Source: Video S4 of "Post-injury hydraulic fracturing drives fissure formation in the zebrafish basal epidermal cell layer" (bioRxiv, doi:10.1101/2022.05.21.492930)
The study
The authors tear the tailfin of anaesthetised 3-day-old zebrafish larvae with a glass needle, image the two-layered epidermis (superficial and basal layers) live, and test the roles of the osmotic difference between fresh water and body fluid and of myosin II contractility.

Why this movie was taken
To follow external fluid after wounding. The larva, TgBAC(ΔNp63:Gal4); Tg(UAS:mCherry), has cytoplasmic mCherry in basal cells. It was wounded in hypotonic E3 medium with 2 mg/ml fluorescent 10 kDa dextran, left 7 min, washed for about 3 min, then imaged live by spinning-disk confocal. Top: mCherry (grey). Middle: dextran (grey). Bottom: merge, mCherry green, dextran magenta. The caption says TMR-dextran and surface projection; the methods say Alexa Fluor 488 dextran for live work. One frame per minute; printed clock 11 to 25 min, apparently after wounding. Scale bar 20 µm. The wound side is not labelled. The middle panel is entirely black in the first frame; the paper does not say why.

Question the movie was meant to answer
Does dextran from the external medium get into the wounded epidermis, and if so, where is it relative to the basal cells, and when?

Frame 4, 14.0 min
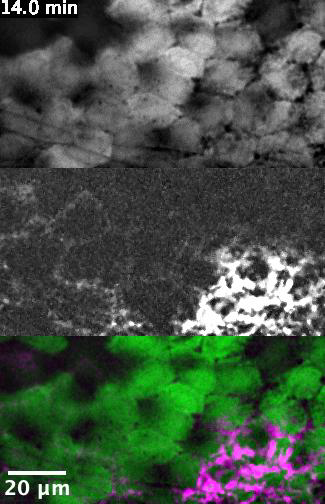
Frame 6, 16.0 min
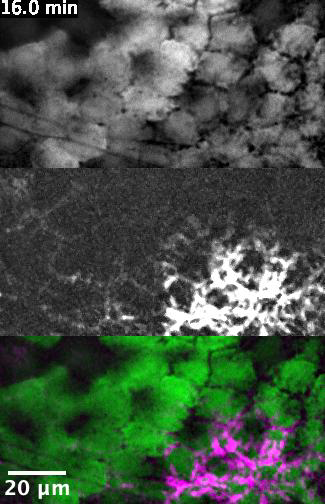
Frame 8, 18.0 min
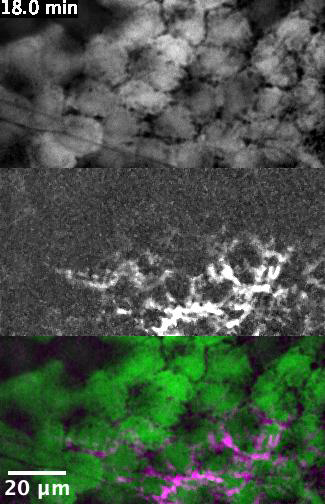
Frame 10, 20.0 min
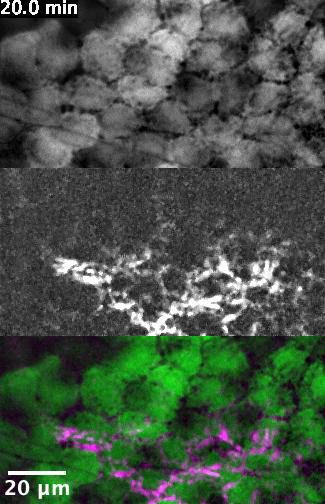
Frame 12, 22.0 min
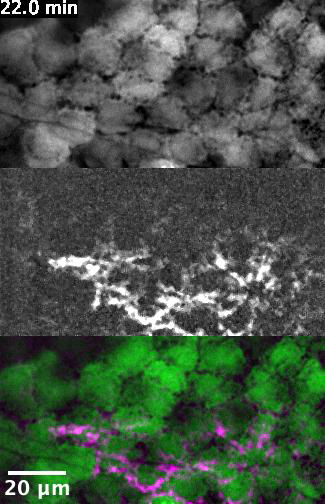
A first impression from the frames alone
Basal cells separate in places that labelled external fluid does not visibly reach. The frames show sharp clefts opening around several mCherry-retaining basal cells from about 14-16 min. Many stay near dextran background to 25 min, although the labelled network lies within a few cell widths. If local arrival of external medium were what parts the cells, cleft and dextran should coincide better. Inference: these clefts may fill with interstitial fluid drawn from deeper tissue or expelled by cells, or with medium that entered without dextran after the wash. Cells might also pull apart before external fluid arrives. The trapped dextran pool is finite, so dilution below detection is a serious alternative.

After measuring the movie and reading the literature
A few skin gaps never show the dye
In one wounded zebrafish larva most gaps between basal skin cells filled with dye from outside, but 18 of 63 tracked gap pieces, clustered on one side, never held it for two frames running; dye also faded from pieces that stayed open, so its absence does not show where the fluid came from.

The tests that would name the fluid in the dark clefts, namely dextran kept in the bath, a marker of internal fluid and z-stacks, cannot be run on this movie. It is one larva, and no other movie carries dextran. The cause is therefore untested.

After a tail tear in fresh water, basal skin cells of a zebrafish larva separate. The paper attributes this to outside fluid and says dextran spread exactly coincided with fissuring. The first reader saw cells parting where dextran did not reach.

That is there, but as a minority. Of 63 tracked pieces of cleft, 45 carried dextran for at least two consecutive frames, including all 37 in the middle and lower parts. Thirteen never did and five did only in isolated frames; these 18 are the upper nine and nine of 17 at the edge of the network. Seven of the upper nine opened between 13 and 16 min. Only four of those nine stay in view to 25 min. On average the upper clefts lie within the null, and an added signal of 0.1 background would have exceeded it; lower clefts exceed background by 0.6-3.3. Many dark clefts lie 6-25 um from the network.

The dextran panel appears normalised frame by frame, so only ratios to background within each frame were used. The first two dextran frames are blank or nearly so and give no timing.

Dextran is also a poor witness after the wash. Six of 17 edge pieces were labelled early and dark later, all still open. Unlabelled fluid following a labelled pulse is the simplest account. It is weakened by the upper pieces, which show no labelled phase, and by the paper's finding that most wounds exclude dextran by 10 min. Water crossing by osmosis, or returned by basal cells that swell by half and then shrink over 15 min, could contribute. All need an osmotic gradient, so the absence of fissures in isotonic medium does not choose between them. Dextran at another depth remains possible: the projection type is described inconsistently.

The mismatch also runs the other way. Faint dextran at left lies almost entirely outside detected clefts, and the paper's isotonic larvae admit dextran without fissuring.

Figure 4A prints the dark clefts unmarked; the model in Figure 7 draws continuous fluid. I found no report of dextran-free fissures, but could not open the later journal version. The count qualifies the word 'exactly'. It does not overturn external fluid as the main filling of these fissures.

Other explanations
1. Internal fluid: interstitial, or water released as swollen cells shrink (about 20%). For: basal cells swell about 50% within 90 s in hypotonic medium and shrink over 15 min, little in isotonic. Against: no volume or internal-fluid measure here; fissures spread as a wave from the wound; 45 of 63 pieces do carry external dextran.
2. Depth or projection artefact (about 15%). For: caption says surface projection, figure legend maximum projection; fissures also run apically (a check and supplied text); faint left dextran lies outside basal clefts. Against: neighbouring clefts in the same projection are filled. No z-stack, so open.
3. Display scaling hides dextran (about 5%). Against: 0.1 background, injected, is recovered.
4. Contraction parts cells without fluid arriving first (about 3%). Against: a gap must fill with something; isotonic larvae do not fissure.
5. Not real gaps (about 2%). Against: they outline labelled cells, and 7 of 9 upper pieces open between 13 and 16 min.

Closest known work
Nearest, opened: the source preprint 10.1101/2022.05.21.492930. Same field, fissures and dextran; claims exact coincidence. Left as new: a count showing 45 of 63 pieces agree and 18 do not, and fading of dextran from open clefts.
PMC7721437 (opened at passages): basal-cell swelling then shrinkage after hypotonic wounding; passages found do not treat fissures or a fluid tracer.
PMC10656516 (opened at passages): osmotic microlumens at vesicle contacts by water permeation; physics precedent, not skin.
PMC10916863 (abstract only): macropinocytosis in Hydra.
The 2023 Curr Biol version is cited; not found in search and not opened, so it could contain this.

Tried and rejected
Ridge filter caught broad dark cells; replaced by a closing-based detector. Raw dextran over time rejected because of the apparent per-frame scaling. Frames 1-2 rejected for timing. Dextran-pool total abandoned because of clipping. Tissue drifts about 32 px up and 36 px left, so pieces were tracked.
Against my reading: 45 of 63 pieces do fill; 2 of 9 upper pieces and 3 of 17 edge pieces cross threshold in isolated frames; two edge pieces are labelled at 20-25 min; pooled values at 12 and 14 min are borderline positive. By fixed region, some upper-right components exceed 1.1 in most frames (for example 3 of 12 at 25 min).

